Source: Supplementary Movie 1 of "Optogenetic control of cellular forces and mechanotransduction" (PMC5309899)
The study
The authors build light-controlled tools to change RhoA activity in cultured MDCK epithelial cells, and test what they do to cell forces and signalling. The tools use CRY2 and CIBN, two proteins that bind each other under blue light.

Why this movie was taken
It is a basic test of the tool in a monolayer of MDCK cells stably expressing two constructs. OptoGEF-RhoA is the catalytic (DHPH) domain of the RhoA activator ARHGEF11 fused to CRY2-mCherry. Its partner, CIBN-GFP-CAAX, is anchored at the plasma membrane. The movie shows optoGEF-RhoA (its mCherry signal) in greyscale; CIBN is not shown. Single panel, spinning-disk confocal. Two pulses of 488 nm light, 10 s apart, are given at t = 0 only in the central area of the field, marked according to the caption by a blue dashed rectangle (not visible in the first and last frames). The printed clock runs from -10 s to 430 s over 45 frames, so about 10 s per frame. Scale bar 20 µm.

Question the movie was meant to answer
Does the distribution of optoGEF-RhoA in the cells change after local blue light, and if so where in the field, how soon and for how long?

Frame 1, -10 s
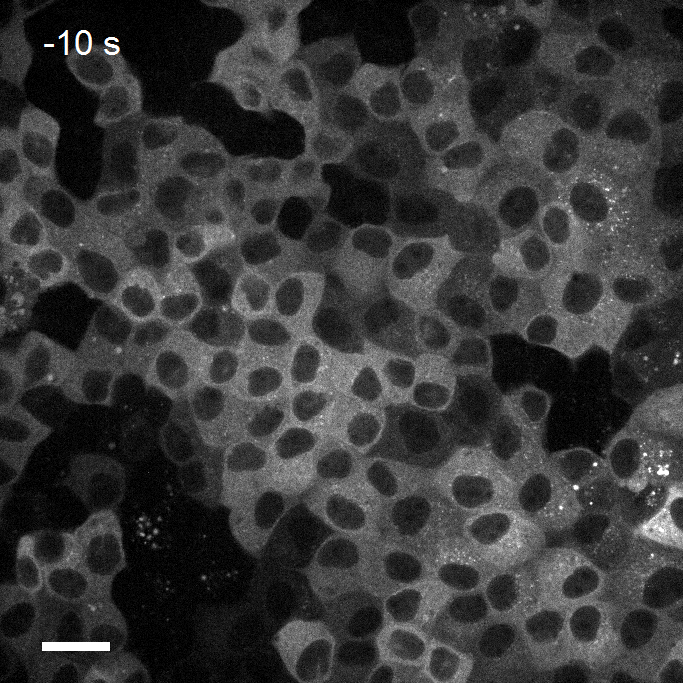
These MDCK cells form an epithelial sheet in which the small GTPase RhoA helps set tension: in its GTP-bound form at the plasma membrane, it drives actin assembly through formins and myosin II contraction through ROCK. The ARHGEF11 DHPH domain catalyses RhoA's exchange of GDP for GTP, and here its access to the membrane is meant to depend on light. In the dark, CRY2 has little affinity for CIBN, so the GEF should stay in the cytosol, away from most membrane RhoA. Blue light switches CRY2 into a form that binds the CIBN anchored at the membrane; from other work, binding takes seconds and reverts in the dark over minutes. The coming pulses test whether only the lit cells relocate their GEF.

At present the system looks at rest. OptoGEF-RhoA fills the cytoplasm diffusely and is largely kept out of the nuclei, and most cell-cell contacts carry no distinct line of signal, so there is little sign of recruitment before light. Neighbouring cells differ widely in expression, and the darkest areas are probably cells expressing little or none, or gaps in the sheet. Bright puncta in a few cells may be vesicles or aggregated fusion protein. The mCherry signal reports where the GEF is, not RhoA activity itself.

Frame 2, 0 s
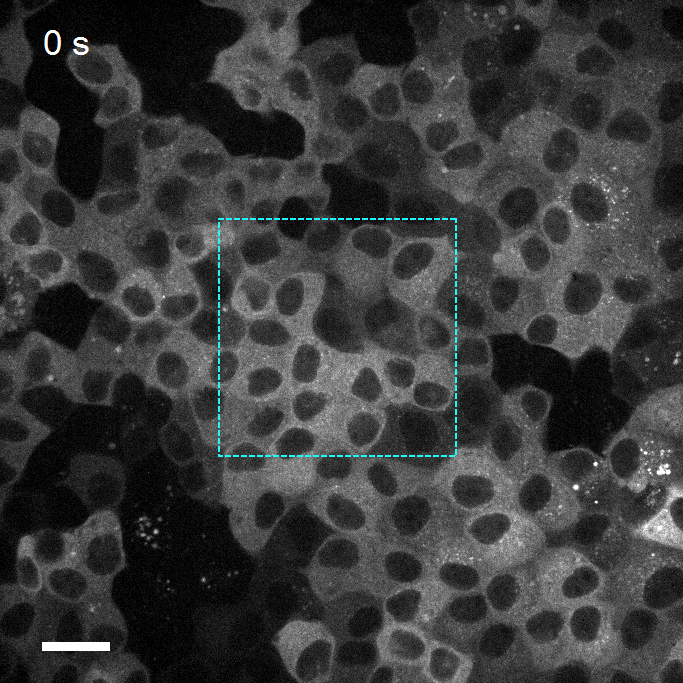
The GEF has not yet moved. In the cells of the marked central area, optoGEF-RhoA still fills the cytoplasm diffusely and stays largely out of the nuclei, no new line of signal has formed along their contacts, and they look no different from cells outside. This frame was probably taken just before the first pulse or within moments of it, too early for enough CRY2 to be photoactivated, diffuse to the membrane and bind CIBN, so it serves as a second baseline. The agreement between the two frames also suggests that imaging mCherry does not itself recruit the GEF, as expected because CRY2's flavin absorbs blue light and hardly any of the longer wavelengths that excite mCherry.

The edge of the lit area cuts through several cells. If the GEF is recruited there, those cells can show whether the response stays at the lit membrane or spreads within a cell, since both unbound GEF and the lipid-anchored CIBN can diffuse.

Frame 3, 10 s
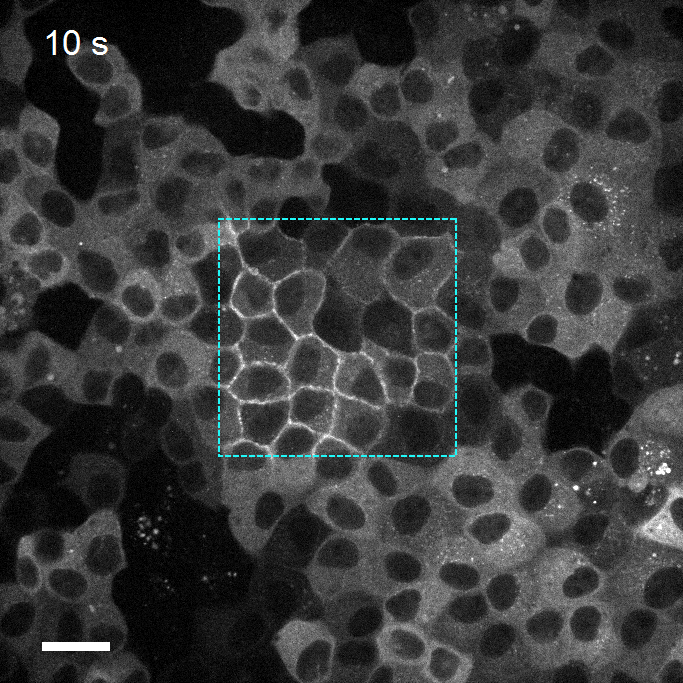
The lit cells have moved much of their optoGEF-RhoA from the cytosol to the plasma membrane within about 10 s, probably mostly in response to the first pulse. Sharp lines of mCherry now trace their contacts while their cytoplasm loses a little under a third of its signal, so the existing pool has relocated; bleaching alone could not brighten the membranes. Photoactivated CRY2 probably diffuses through the cytosol until CIBN captures it; in fission yeast, half of such recruitment takes under a second (PMC7565336). Contacts between strongly expressing cells tend to be brighter and those of weak expressers faint, as expected if the amount of GEF limits recruitment, although each line may combine two apposed membranes.

Cells wholly outside keep diffuse GEF. In cells cut by the lower border, bright contours largely stop near the edge of the lit area, yet the cytoplasm of their unlit ends has already dimmed by about a tenth. Unbound GEF is probably diffusing from there into the depleted lit part of the same cell. Cell outlines have not obviously changed. The GEF is now placed to activate membrane RhoA, but this signal does not show RhoA activation or contraction.

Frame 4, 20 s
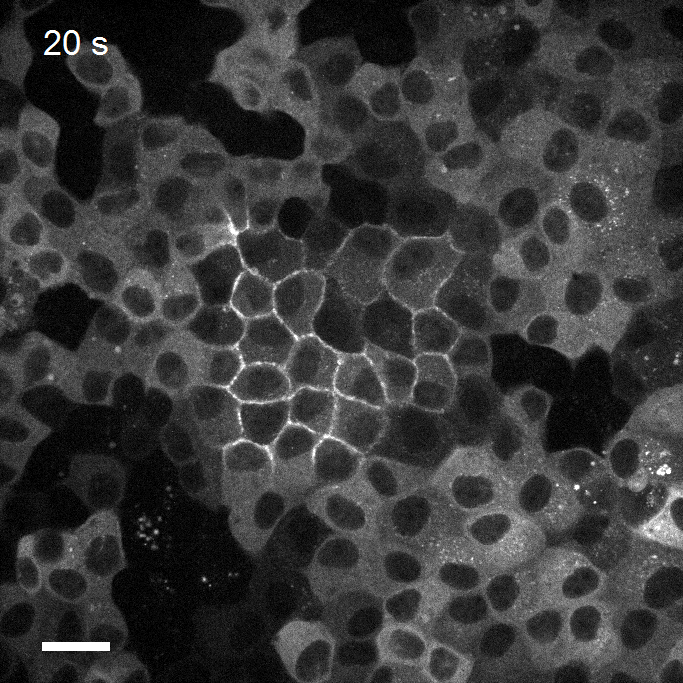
The lit cells hold their optoGEF-RhoA at the plasma membrane, and recruitment now looks close to a plateau. Their contact lines are a little crisper than at 10 s, but about four fifths of the shift had already happened, so the second pulse probably converted only a modest remainder of CRY2. The haze left in their cytoplasm may be unbound GEF or GEF on membranes above and below the focal plane.

The cells cut by the lower edge now show polarised recruitment: the GEF lines their lit contacts and runs a few micrometres past the edge before fading, while their unlit ends have no lined contacts. Those ends nevertheless feed the response. Their cytoplasm has dimmed by about 15 to 25% as far as roughly 10 µm beyond the edge, whereas neighbours just beyond them hardly change, so unbound GEF probably evens out through each cell's cytosol and is drained by capture at the lit end. Contacts crossing the upper edge near its left corner have also brightened for a few micrometres outside. This short spread of bound GEF probably reflects activated CRY2 diffusing before capture, complexes sliding in the membrane, or some scattered light. Cells farther away remain unchanged, and outlines show no clear contraction.

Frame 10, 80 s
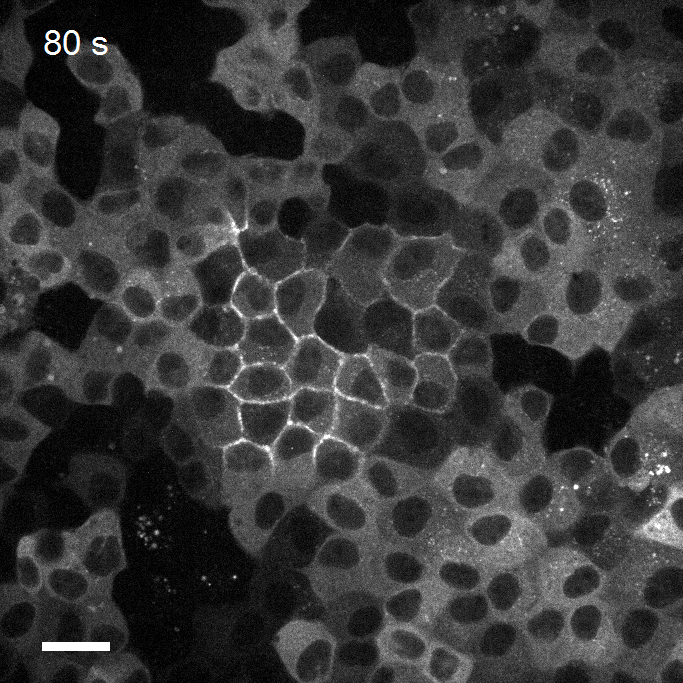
The lit cells keep their optoGEF-RhoA at the plasma membrane for at least a minute after the second pulse, without further light. CRY2 evidently stays active after the pulse ends, so CIBN can hold the GEF or recapture it after brief release. The plateau lasts to about 50 s, and only about a tenth of the shift has been lost by now, while the cytoplasm begins to refill. This is probably the start of CRY2's dark reversion, which takes minutes in other work; mCherry bleaching is still negligible. Release is therefore far slower than the roughly 10 s capture.

The recruited zone has not widened. In the cells along the lower edge, the GEF still fades within a few micrometres of the boundary, and their far ends stay unlined though dimmer than before the light, so slow spread along the membrane has not carried the response further.

In one lit cell at the lower edge, a single bright dot has grown inside the nucleus since the pulses. It is probably a cluster of the small nuclear GEF pool, because blue light also makes CRY2 bind itself (PMC5601944), although one dot is weak evidence.

The contact network keeps its shape, so any RhoA-driven contraction is too small to see in this plane. Puncta in distant unlit cells shift position, which favours vesicles over fixed aggregates and is unrelated to the light.

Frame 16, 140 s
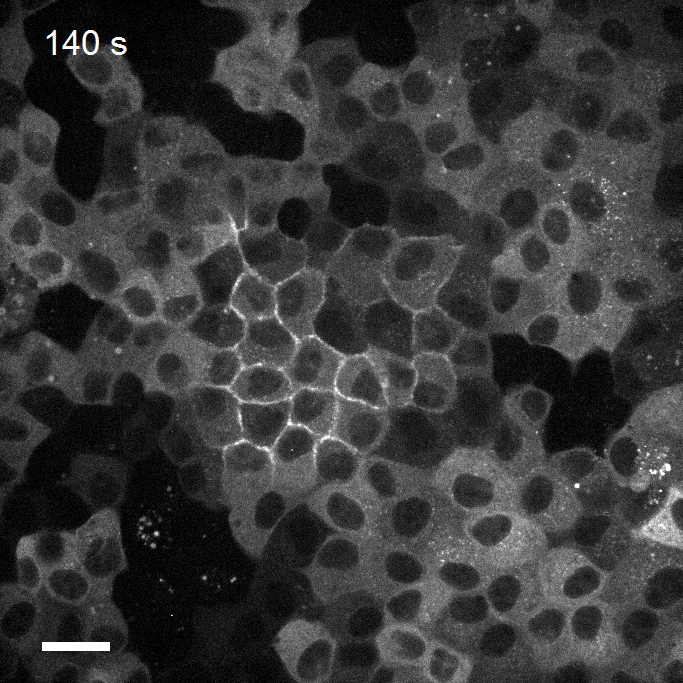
The lit cells are beginning to return their optoGEF-RhoA to the cytosol. Their contact lines fade gradually over this minute and look softer, while the cytoplasm beside them becomes slightly hazier, so the contrast between membrane and cytosol falls. Cells outside keep nearly the same brightness. Bleaching alone should dim all cells and cannot refill the cytosol, so net release, probably from CRY2 reverting in the dark and letting go of CIBN, is the better explanation for the softening first seen at 80 s.

Release is still partial: strong expressers keep clear contours more than two minutes after the pulses, whereas the fainter contacts toward the upper right are becoming hard to separate from cytoplasm. That need not mean faster release there, since they began with less GEF.

The recruited zone fades in place without spreading, perhaps because freed CRY2 has mostly reverted and cannot rebind elsewhere. Contacts keep their layout, with no clear contraction.

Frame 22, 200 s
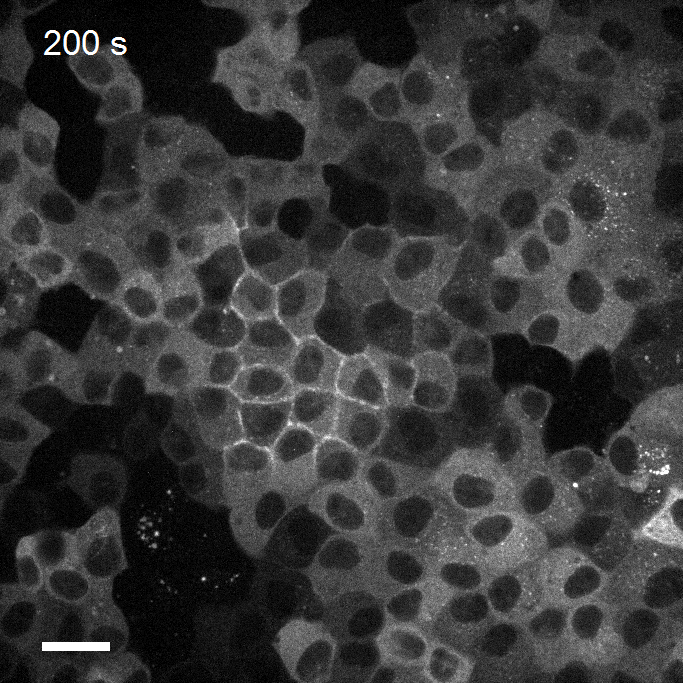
The lit cells keep releasing optoGEF-RhoA into the cytosol, and by 200 s the membrane pool is clearly smaller. Their contact lines fade steadily, without a sudden step, and stand out less from the cytoplasm, while unlit cells hold nearly the same brightness. A gradual decline is what many CRY2 molecules reverting independently would produce, each losing its grip on CIBN at a random moment. The freed GEF stays out of the nuclei, so it is returning to its resting distribution.

Strong expressers in the middle of the lit area still have continuous contours, so some CRY2 probably remains active more than three minutes after the pulses. The large cell toward the upper right has nearly lost its outline against its cytoplasm, and the bright contacts just beyond the upper left corner have dimmed too.

As the GEF leaves, its access to membrane RhoA should fall, and GAPs could then return RhoA to its GDP form, though this signal cannot show that. The contact network keeps its shape.

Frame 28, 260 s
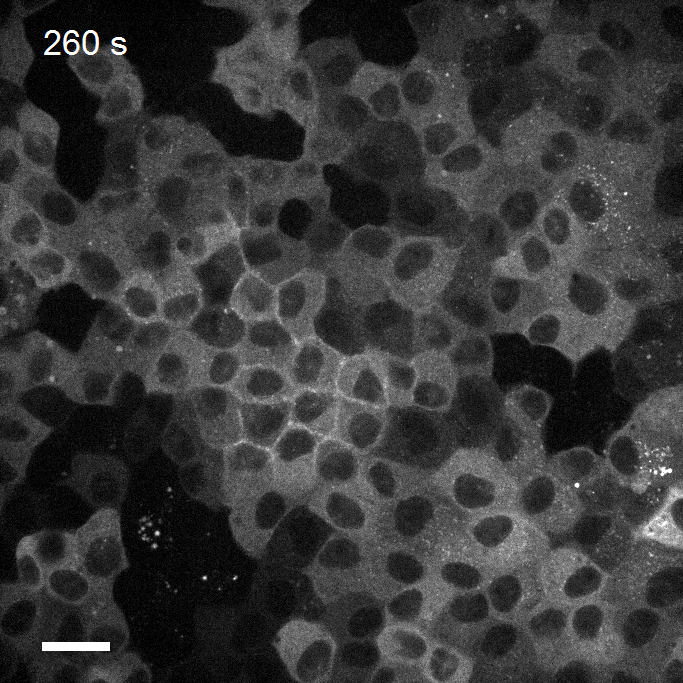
The lit cells have now returned much of their recruited optoGEF-RhoA to the cytosol, and the membrane pool is a remnant. The contours of the strong expressers, continuous at 200 s, have become thin and uneven, with the clearest stretches between cells in the middle of the lit area. Their cytoplasm now looks much like that of unlit neighbours. Because most contacts carried no line before light, these remaining lines suggest that some CRY2 is still bound to CIBN more than four minutes after the pulses.

The freed GEF fills the cytoplasm without visibly piling up beside the membrane, as expected if diffusion is fast and slow CRY2 reversion sets the pace of release. The cells along the lower edge are losing their polarity too: their lit contacts fade and their two ends look increasingly alike.

The contacts keep their layout, so recovery involves the GEF's location rather than any visible change in cell shape. Vesicle-like puncta keep rearranging in an unlit cell far to the right.

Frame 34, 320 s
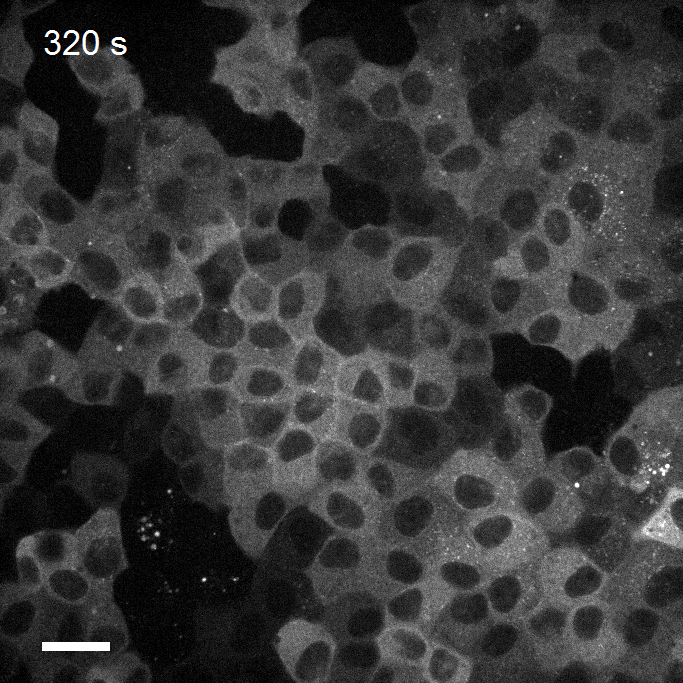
The lit cells are close to their resting state: most of their optoGEF-RhoA is back in the cytosol, with only about a quarter of the membrane pool left. Contours that were still thin, traceable lines between the middle cells at 260 s have faded gradually into soft, broken edges, most visible around a few strong expressers and the cells toward the upper left. These traces probably mark the last CRY2 still bound to CIBN, although faint edges are now hard to tell from cytoplasm meeting at a contact.

Across the lower edge, lit and unlit cells now look much alike. The unlit ends of the cut cells have refilled to nearly their signal before light, as expected if GEF released at the lit contacts spreads back through the cytosol, so little remains of the spatial pattern that the light imposed. The dot in the nucleus of the lit cell at that edge has also dissolved, which supports a light-induced, reversible cluster. The GEF is still largely kept out of the nuclei, and the previously lit cells are not left clearly darker than their neighbours, which supports reversible relocation rather than loss of the protein. Contacts still keep their layout, with no clear contraction or relaxation.

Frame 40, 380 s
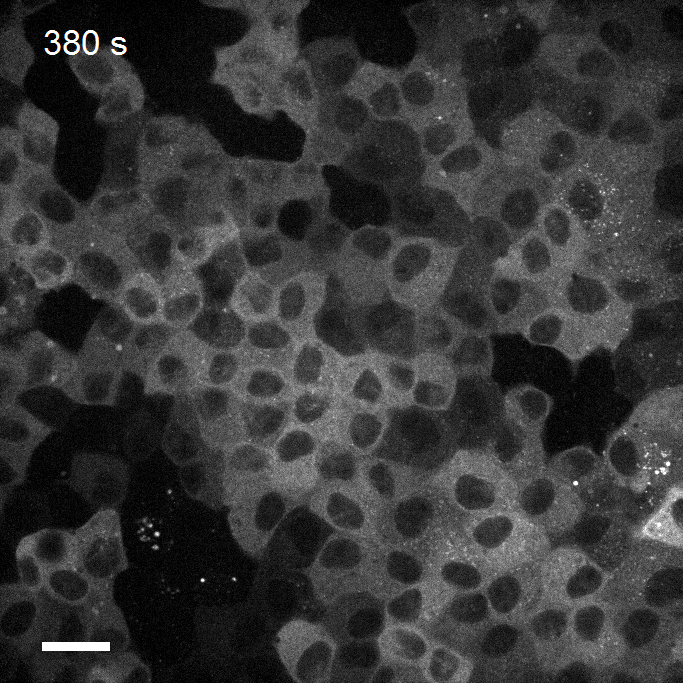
The lit cells have returned most of their optoGEF-RhoA to the cytosol. The soft edges still present between the middle cells at 320 s have mostly blended into the cytoplasm, and this last change is small and gradual. That fits independent CRY2 reversion: as fewer molecules remain bound to CIBN, fewer let go each minute. Return is not complete, however. Faint lines still run between some middle cells where the cytoplasm was continuous before light, at roughly a sixth of their peak contrast, and they probably hold the last bound GEF. The rims toward the upper left and at the right end of the middle group are less telling: similar rims were there before light and occur on unlit cells, so they may simply be cell edges.

The former light boundary can no longer be picked out, so the GEF's position keeps only a weak record of the pulses. The most obvious movement is now among vesicle-like puncta in unlit cells at the right. Contacts keep their layout. The GEF's return does not show when RhoA activity itself subsided.

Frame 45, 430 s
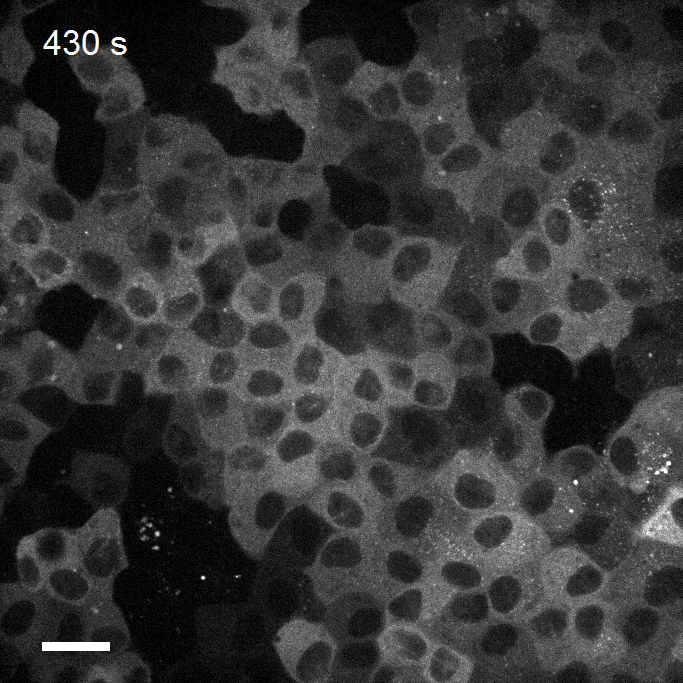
The cells lit at the start have settled close to rest, and optoGEF-RhoA hardly changes its distribution over these last 50 s. It fills their cytoplasm and stays largely out of the nuclei, much as before the pulses. The rims at the right end of the middle group and toward the upper left are still there without clear fading, as expected of ordinary cell edges already present before light. Between some middle cells, though, faint contact lines remain that were absent before light, at roughly a sixth of their peak contrast, so a small CIBN-bound remainder probably persists.

Over the whole movie, the lit cells captured most of the GEF within about 10 s, kept the membrane-bound pool within a few micrometres of the light boundary while drawing unbound GEF from the unlit ends of cut cells, and released it gradually: about half by 200 s and most by six minutes. Fast capture with slow release means brief pulses give minutes of membrane localisation. Contacts never visibly rearranged, so whether RhoA activity and tension followed the GEF needs other readouts. Vesicle-like puncta still shift in unlit cells, both at the right and in weakly expressing cells at the lower left.

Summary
These MDCK cells keep the RhoA activator optoGEF-RhoA in the cytosol until blue light lets its CRY2 part bind CIBN at the plasma membrane. At -10 s and 0 s the GEF was diffuse and largely kept out of the nuclei. By 10 s the lit cells had made about four fifths of the shift, so contacts sharpened while the cytoplasm dimmed by a little under a third. Recruitment was at its plateau from 20 to about 50 s, without further light. The contacts then faded and the cytosol refilled, slightly by 80 s, by about a quarter at 140 s and about half at 200 s, probably as CRY2 reverted in the dark and released CIBN. Only faint edges remained at 320 s, and by 380–430 s the GEF was close to its resting distribution, with roughly a sixth of the peak contact contrast left. Fast capture and slow release thus turn two brief pulses into minutes of membrane localisation. Contacts kept their layout throughout. The mCherry signal reports GEF position, so RhoA activation and contraction were not measured here.

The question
Yes, and the movie answers it clearly. OptoGEF-RhoA moved from cytosol to plasma membrane in the lit central cells, while distant cells stayed diffuse. The membrane response reached only a few micrometres past the lower edge and along contacts crossing the upper edge near its left corner. The cytosol was affected farther: the unlit ends of cut cells dimmed to about 10 µm from the edge, then refilled. Comparing -10 s and 0 s with 10 s shows the onset, within about 10 s, and 20 s shows the plateau and its borders. Frames from 80 to 320 s show the gradual return, half complete near 200 s, and 380 and 430 s show near-complete recovery. The remainder at 430 s is small but probably real, because those contacts carried no line before light.

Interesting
First, cells cut by the lower edge held a polarised GEF distribution for over two minutes (10–140 s): lit contacts were lined while the unlit ends stayed diffuse yet lost about 15 to 25% of their cytosolic signal. Activated CRY2 may be captured before it travels far, while unbound GEF evens out through the cytosol, so the lit end draws on the whole cell's supply. I am confident of the pattern, less of the cause. Photobleaching recovery of the recruited and cytosolic GEF, with varied CIBN levels, would test it.

Second, membrane GEF varied greatly between contacts and followed expression before light only in part; some strong expressers had weak lines. Weak expressers might receive a smaller RhoA input from the same light, but contact height and CIBN level could matter too. The variation is clear, but its effect is a guess. Mosaic cultures measured for GEF, CIBN and RhoA biosensor signal cell by cell could test this.

Third, contacts showed no clear shortening despite minutes of recruitment: the lit area changed by no more than about 0.2% between the plateau and 140 s, within what neighbouring tissue did. In the paper's movie of a membrane marker with pulses every 20 s for 5 min (Supplementary Movie 8), the same measurement finds about 2 to 3% compaction. Two pulses may thus be too little input for visible contraction, neighbours may pull equally, or contraction may act in another plane. I am fairly sure of the stable layout only. Traction force microscopy after one, two or many pulses, with a catalytically dead GEF, would help distinguish these.

